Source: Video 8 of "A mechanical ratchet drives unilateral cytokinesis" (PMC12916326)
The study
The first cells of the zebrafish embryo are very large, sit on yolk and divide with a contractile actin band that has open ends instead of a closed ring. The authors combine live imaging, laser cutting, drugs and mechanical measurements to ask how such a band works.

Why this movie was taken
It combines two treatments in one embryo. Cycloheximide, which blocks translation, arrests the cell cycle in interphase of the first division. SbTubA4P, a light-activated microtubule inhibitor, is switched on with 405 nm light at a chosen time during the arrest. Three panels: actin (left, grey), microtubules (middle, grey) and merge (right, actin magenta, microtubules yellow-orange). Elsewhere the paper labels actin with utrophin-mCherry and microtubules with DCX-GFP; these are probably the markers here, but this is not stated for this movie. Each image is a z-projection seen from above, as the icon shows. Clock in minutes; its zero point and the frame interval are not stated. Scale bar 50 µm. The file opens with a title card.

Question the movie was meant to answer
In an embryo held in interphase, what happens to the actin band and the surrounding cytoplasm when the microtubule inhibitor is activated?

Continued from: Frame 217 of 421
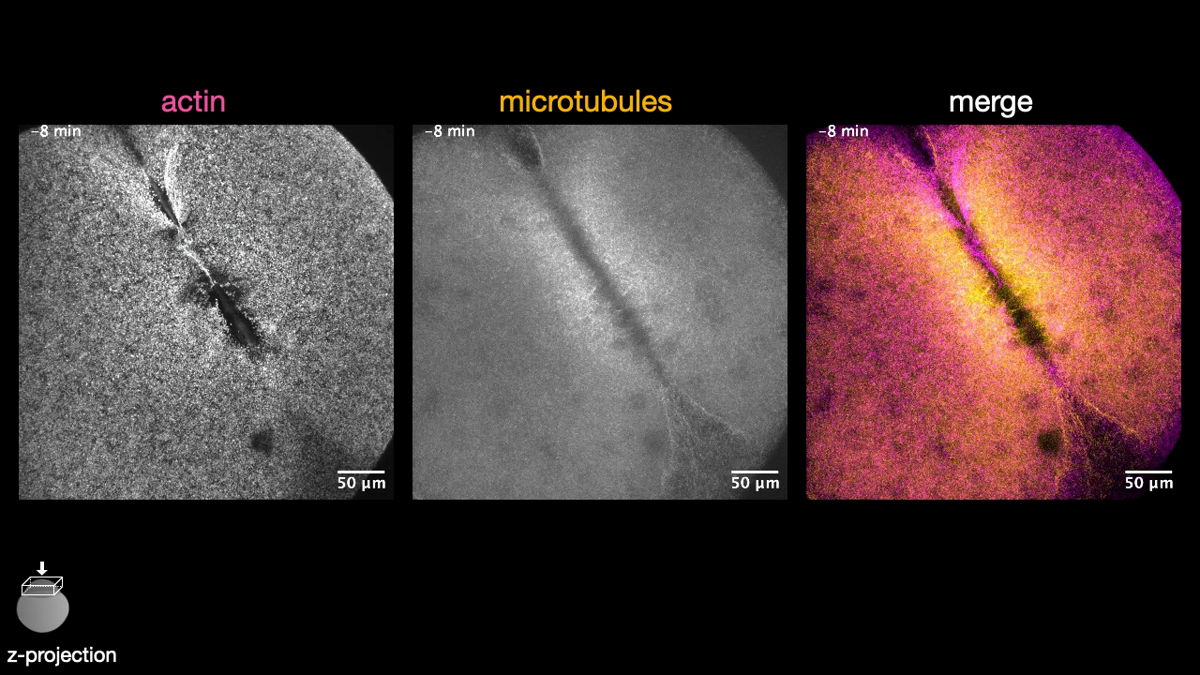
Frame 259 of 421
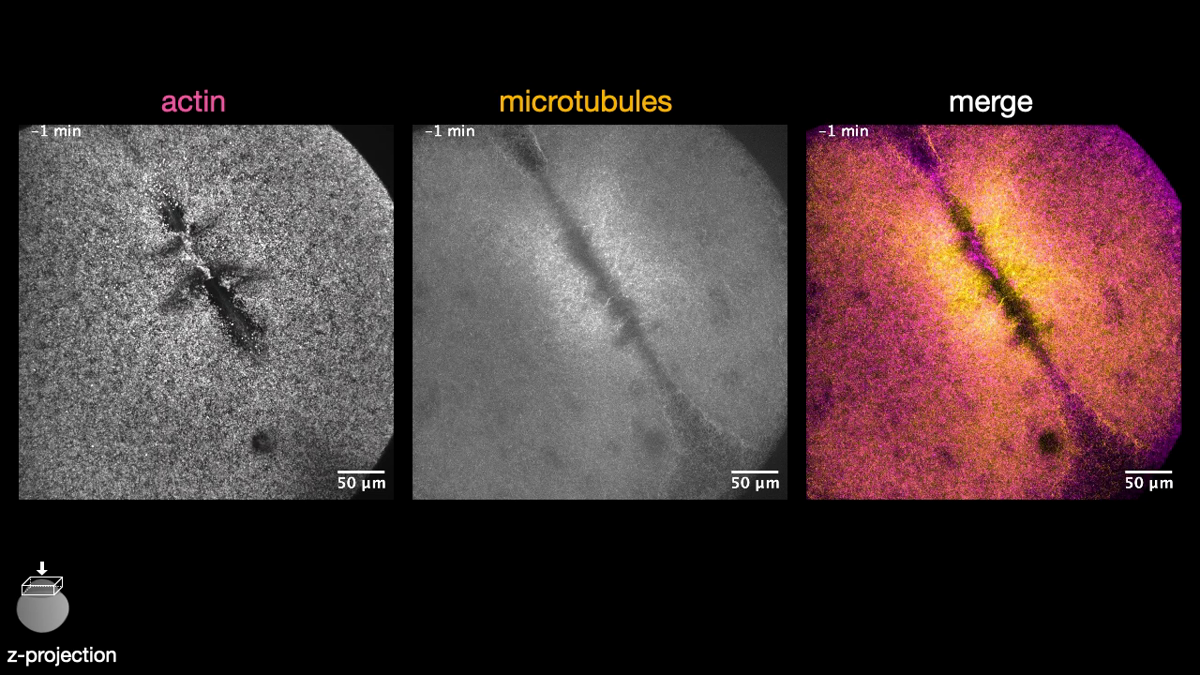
With its microtubules still present just before zero, the zygote has largely stopped lengthening its furrow and is mainly closing it at the surface. The thick actin fold beside the far end disappears by about −5 min and the groove there shrinks to a small pit. The microtubule-poor channel still runs almost the full length, so the walls are probably meeting above a deeper furrow that remains.

Actin-poor pockets lengthen into paired rays on opposite walls, at the ends of the closed seam where it opens into groove. Microtubule signal persists beneath them. This pairing favours cortex puckering or being strained where the walls pinch together, more than the steady addition of new membrane, though retraction cannot be excluded.

Microtubules stay dense beside the middle, but the strands in the first cleft become less distinct and its dark space shrinks slightly. Some cytoplasm may already be returning there, so only faster or wider refilling after zero would implicate microtubule loss.

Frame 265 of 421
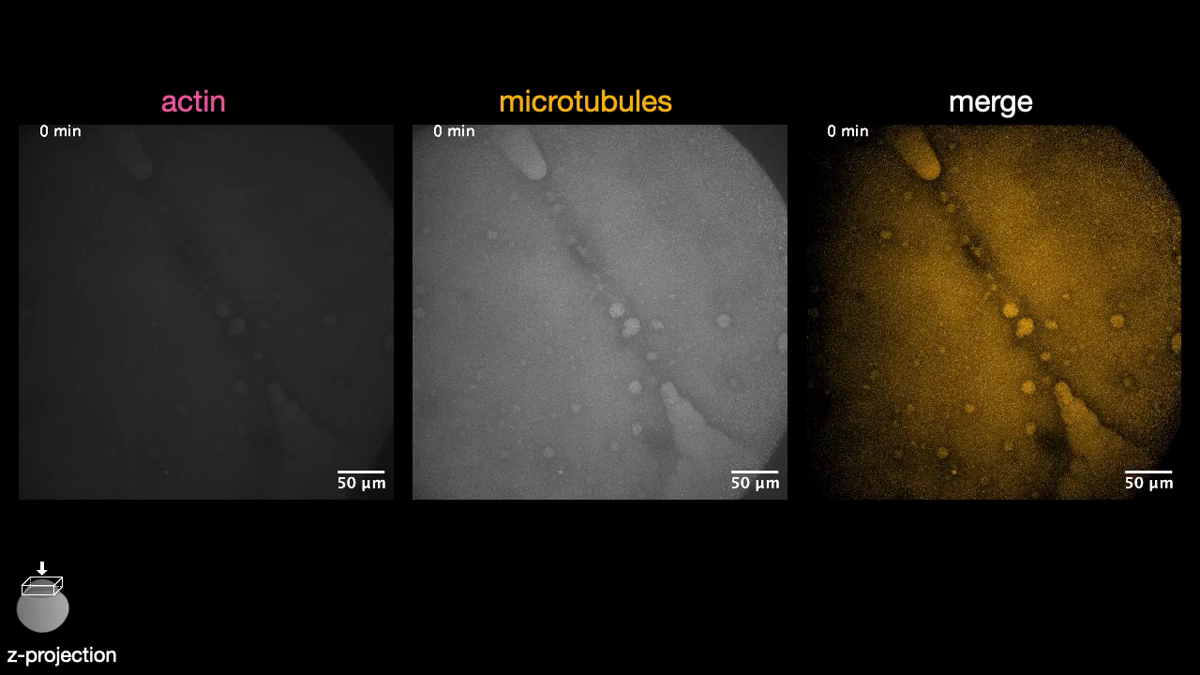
The zygote has reached the clock's zero, when SbTubA4P is probably being activated, but this frame cannot show whether its microtubules have gone. Fine actin texture and microtubule strands vanish together while the cytoplasm becomes evenly hazy and the clefts turn from dark to bright. A drug acting on tubulin would not do all this within a minute, so the image was probably taken under the 405 nm light itself, which excites the markers poorly but makes yolk autofluoresce.

Read that way, the frame shows the anatomy under the furrow. Yolk probably fills both marginal clefts, supporting the view that cytoplasm has been drawn away from there, and rounded bodies, probably yolk granules, line the furrow and dot the cytoplasm. The large marker-free spot stays dark, so my earlier yolk-granule reading fits it poorly; a vesicle is likelier.

In the first cleft the yolk signal reaches about 30 µm farther along the furrow than the open cleft did at −17 min. The cleft therefore probably kept advancing while a thin layer covered it, and its slight shrinkage in the last minutes is better explained by that cover than by cytoplasm returning. No backflow is visible yet.

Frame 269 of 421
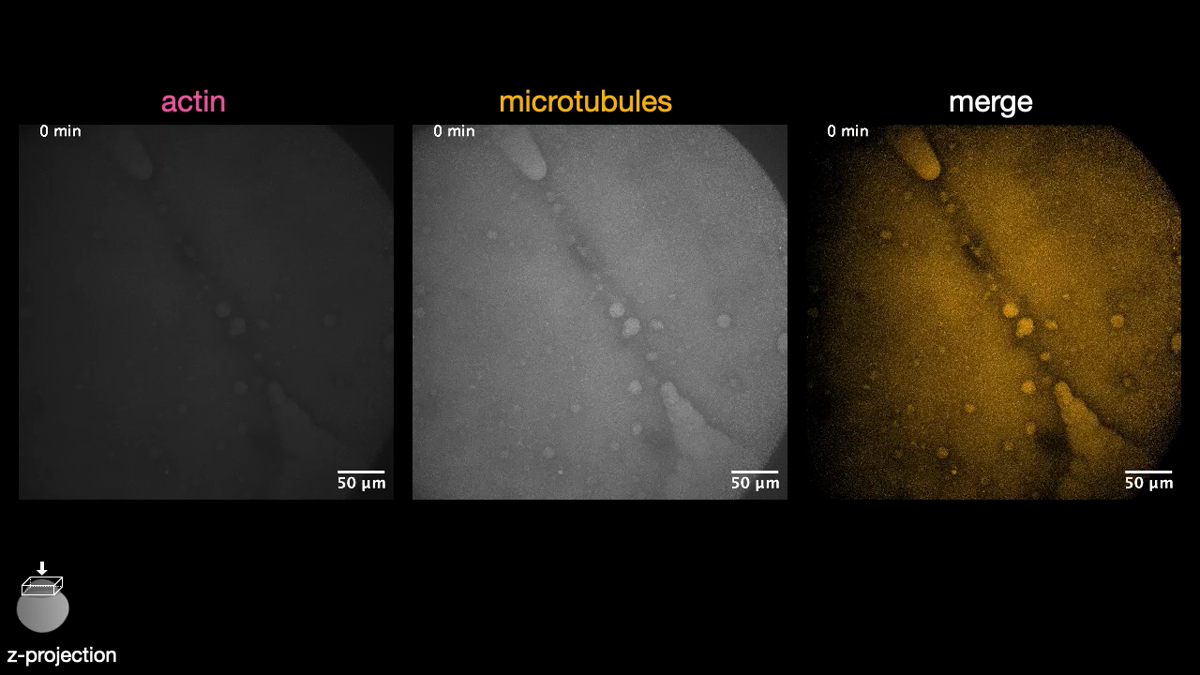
The zygote has not visibly changed: the clock still reads 0 min, and the furrow, both marginal clefts and the rounded bodies along the furrow keep their places. The movie is probably holding on this moment, so it shows neither microtubule loss nor a failure of the inhibitor, and the furrow's stillness is no evidence that it resists relaxing.

The held view does support one earlier reading. The same clefts and rounded bodies appear faintly in the actin channel as well as strongly in the microtubule channel, as expected from yolk autofluorescence with a broad spectrum rather than from tubulin collecting there. The bodies cluster along the furrow, probably because cytoplasm there has been thinned or pushed aside, exposing yolk near its floor. If the displaced cytoplasm returns once microtubules are lost, it should refill the two clefts and cover this line.

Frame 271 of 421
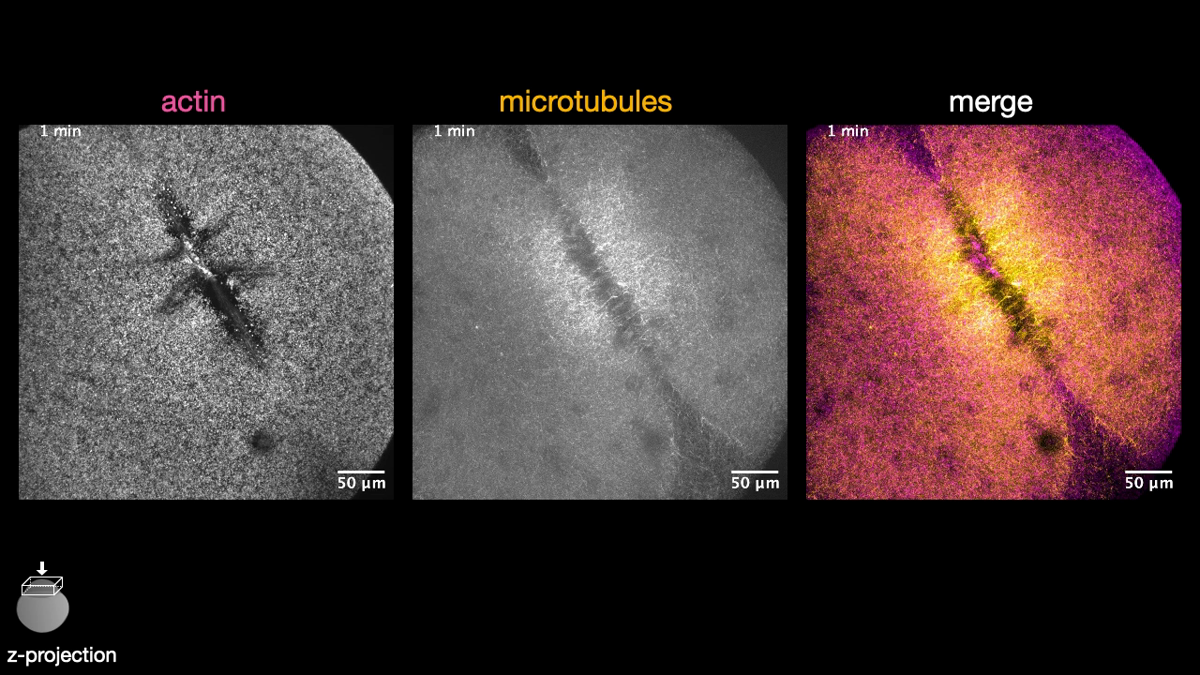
The zygote still holds both marginal clefts open at 1 min and has not lost its microtubules. Fine strands remain in the flanks, especially beside the middle of the furrow, and some extend into or across the microtubule-poor channel. Actin texture returns together with them, and the clefts and rounded bodies lose their bright glow. This supports reading the 0 min view as 405 nm autofluorescence, since neither network could plausibly vanish and rebuild this quickly.

SbTubA4P is a light-activated tubulin inhibitor that acts at the colchicine site and blocks polymerisation (PMC9145521), so loss should lag behind the light, depending on how fast microtubules turn over. Two compact bright spots of microtubule marker now lie in the cytoplasm on one side of the furrow, where none could be seen at −1 min; what they are is unclear, but they can serve as tracers of flow.

Cytoplasm has not visibly flowed back into the clefts, which keep nearly the same reach. The surface has begun to change, however: the actin-poor groove is longer than at −1 min, by about 15 µm, mostly at its far end, where only a small pit had remained. Actin keeps its central seam and paired rays. The first sign of relaxation may therefore be the closed surface groove pulling open again outward.

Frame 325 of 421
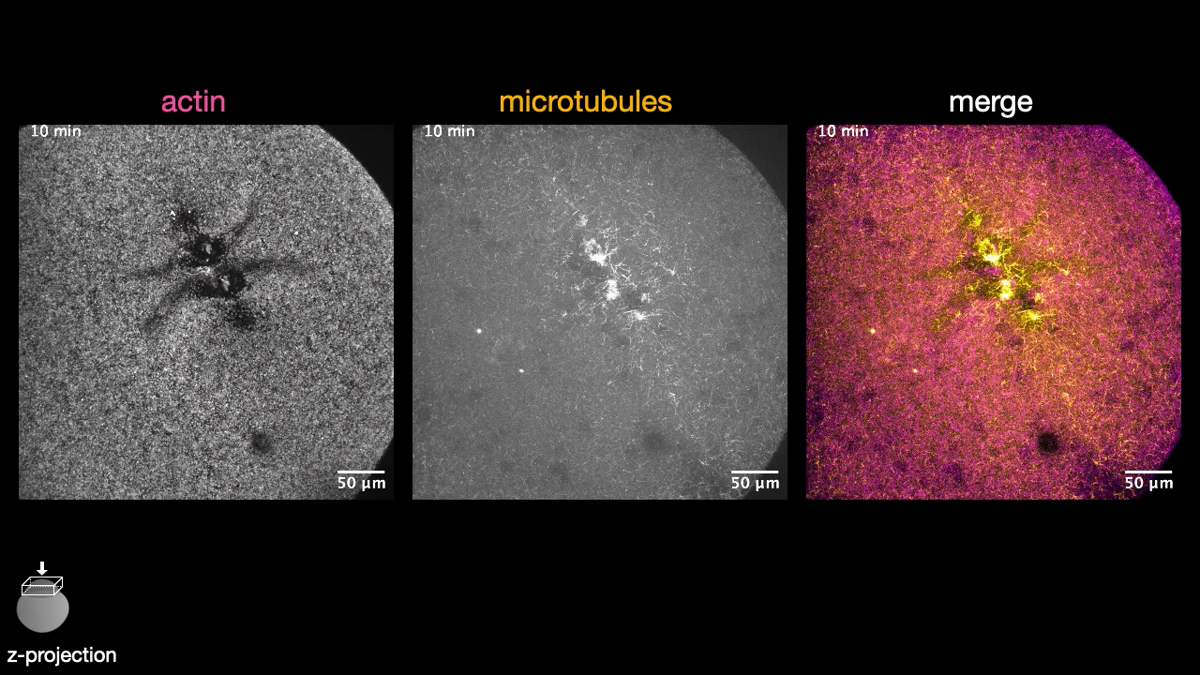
The zygote is losing most of its microtubules, and its displaced cytoplasm flows back. Strands in the dense flanks thin from about 4 min and are sparse by 10 min, over a more even haze that may include released reporter. The far cleft nearly fills by 4 min as the microtubule-poor channel becomes obscured; the first cleft narrows steadily and loses about two thirds of its area by 10 min. One bright microtubule-marker spot drifts about 28 µm, mostly parallel to the furrow toward the refilling first cleft, a direct sign of return flow. Many strands remain when refilling begins, so partial weakening of the network may suffice, although this embryo has no light-only control.

The surviving microtubules gather into bright clumps in the actin-poor middle. They may be remnants of the furrow microtubules that normally cross the cleavage plane (PMC2686166), bundled or swept together; poor drug access is less likely.

The actin-poor groove first lengthens to about 215 µm at 2 to 3 min, then shortens to about 155 µm by 10 min while its rays lengthen across it. The ribbon on its floor fades from view by about 5 min, and the bright central seam twists and breaks into clumps. The furrow thus springs outward before its middle gathers inward, as expected if the band loses its hold at the ends yet something keeps contracting; fading of the ribbon could also mean the band is breaking or moving out of view.

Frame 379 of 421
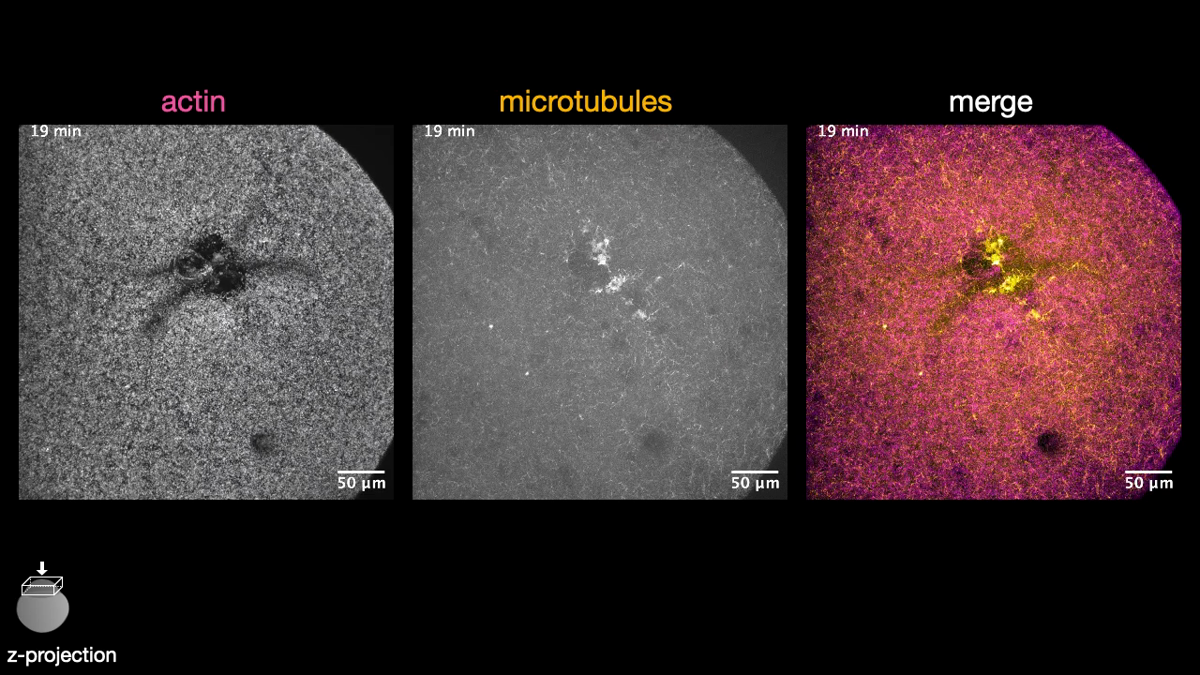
The zygote nearly finishes relaxing: cytoplasm refills the last of the first cleft, and the cell margin regains a rounded outline by 19 min. The deformation is therefore largely reversible, as expected if microtubules had been holding displaced cytoplasm against a restoring force, probably cortical tension, yolk pressure or gravity. The return slows, since most of it had happened by 10 min.

Long strands beside the furrow shorten or vanish and the central clumps shrink to about half their area, so the stable population I proposed is being lost too, only more slowly. Sparse short filaments remain throughout the cytoplasm, so depletion is incomplete.

The outlying actin-poor pockets disappear, leaving one compact pocket about 75 µm long with rays, some fading. One bright microtubule-marker spot moves about 14 µm toward it, whereas the spot that had drifted with the backflow now moves only about 7 µm and the marker-free spot stays put, suggesting local inward flow. From about 14 to 18 min a rounded, microtubule-poor body roughly 30 µm across, rimmed by thin actin, becomes distinct beside the pocket; it may be a bleb or membrane pinched off from the furrow, but neither is shown. Together these suggest that the middle still contracts although the furrow ends have relaxed. The band may therefore have lost its anchorage rather than its contractility, but the band itself remains unresolved.

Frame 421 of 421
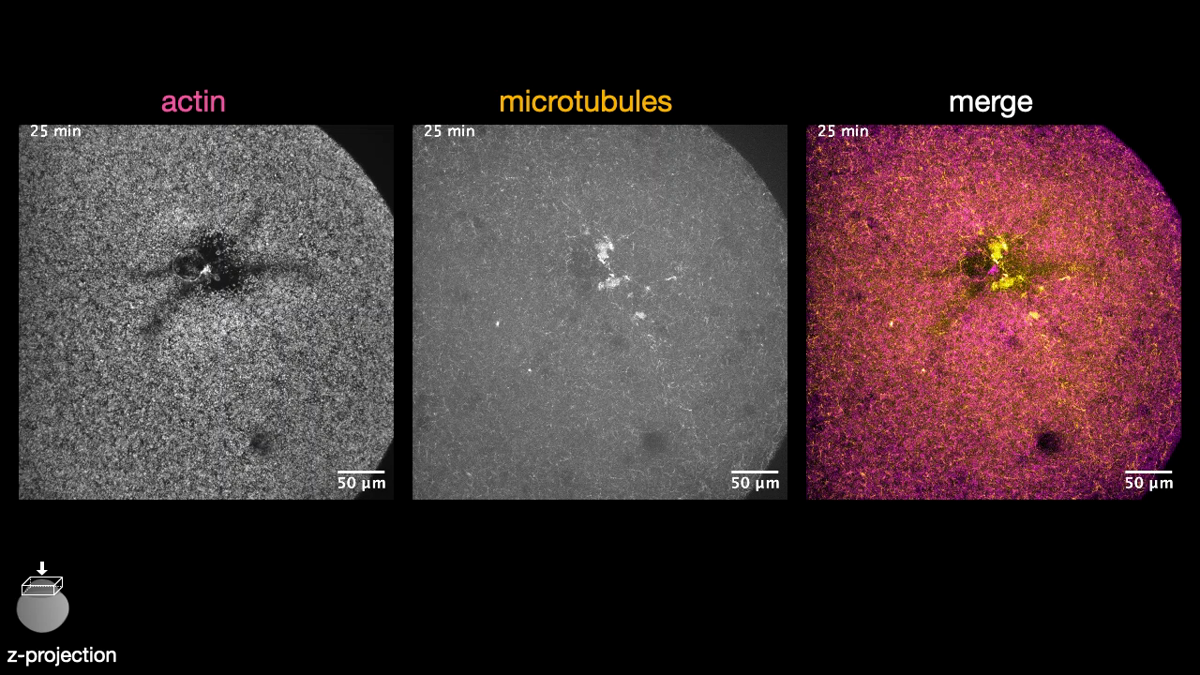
The zygote has settled into its relaxed shape. Neither cleft reopens between 19 and 25 min, the margin stays smoothly rounded, and no new furrow or asters form, as expected if interphase arrest holds and the inhibitor still limits regrowth. Sparse short filaments and the central microtubule clumps persist with little further loss, so a resistant fraction remains; my suggestion that the central population was simply being lost more slowly now looks too strong.

Local contraction probably continues in the middle, but only weakly. Irregular actin strands beside the rounded body condense into a compact bright clump, while the body keeps its thin curved actin rim. A bright microtubule-marker spot creeps about 7 µm closer while the marker-free spot stays put. The pocket, however, keeps its length of about 70 µm, and its rays keep their reach and contrast, so the cortex around it neither gathers much further nor relaxes. If the rays are wrinkles, some inward pull is probably still being held, or the cortex has set in that shape.

Together, the movie supports microtubules holding displaced cytoplasm in place while actomyosin deforms it. It does not resolve the band, and without a light-only control or a replicate it cannot show whether the band slackened, detached or broke.

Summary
The zebrafish zygote cleaves by shortening an open-ended actomyosin band across a cytoplasmic cap on yolk. Microtubules probably stiffen the cytoplasm and hold each gain. At −34 min this interphase-arrested cell already had a furrow flanked by dense microtubules, with a faint actin ribbon, probably the band, on its floor. From about −29 min both ends of the furrow were drawn inward, opening clefts that probably exposed yolk. From about −13 min the surface groove and the clefts were partly covered over, and by −5 min lengthening had largely stopped. Yolk glow at zero showed that the first cleft still reached deep beneath its cover, so earlier backflow is unlikely.

At 0 min a one-timepoint haze with glowing clefts probably marks the 405 nm light. Microtubule strands were still present at 1 min, thinned from about 4 min and were sparse by 10 min. The actin-poor surface groove first lengthened, to about 215 µm at 2 to 3 min, then shrank to about 75 µm by 19 min. Cytoplasm nearly refilled the far cleft by 4 min and about two thirds of the first by 10 min, and the margin was rounded by 19 min. At 25 min only short filaments and central microtubule clumps remained, beside a compact, actin-poor pocket with persistent rays.

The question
The movie answers the cytoplasm part fairly clearly: displaced cytoplasm flows back as microtubules are lost. Frame 163 shows the indented cell, frames 269 and 271 show the clefts still open around activation, and frames 325 to 421 show refilling without recovery. In the paper's movie of another cycloheximide-arrested embryo, with no activation shown, the cleft over the yolk stays open to 49 min, although its outer surface notch closes. Arrest alone therefore need not cause the refilling, and surface closure is not a sign of it. Cause is still not fully secure: many strands remained when refilling began, and this movie has no light-only control or replicate.

The band part is answered only partly. The ribbon on the groove floor fades by about 5 min, and the central actin seam crumples into clumps and ends as one compact clump. When the inhibitor is activated during a normal division, another of the paper's movies shows the band shortening from its ends and collapsing to a clump by about 25 min. A similar collapse is therefore the likeliest reading here, but the projection does not resolve whether the band slackened, detached or broke.

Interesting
1. The middle of the furrow probably keeps contracting after its ends relax: the groove springs outward first, then the actin-poor pocket shortens, an actin remnant compacts and a microtubule-marker spot moves inward by about 14 and then 7 µm. The band may lose anchorage before contractility. Confidence is moderate, as backflow could carry the spot. Test: image myosin, track cortex and cytoplasm separately, and inhibit myosin after activation.

2. Bright microtubule clumps outlast most filaments in the middle. They could be stabilised furrow microtubules or swept-together bundles. Persistence is clear; their identity is a guess. Test: stain for acetylated tubulin, measure turnover by photobleaching, and follow tagged plus ends.

3. Actin-poor pockets with paired rays appear before zero, lengthen after it and stay to the end while microtubule signal persists beneath. They are probably wrinkles pulled by local contraction, since another of the paper's movies shows wrinkles beside the band relaxing where it is cut; retracting cortex or new actin-poor membrane remain possible. I am confident of the actin loss, less of its cause. Test: add a membrane marker, cut the central actin clump and see whether the rays relax, and block membrane delivery.

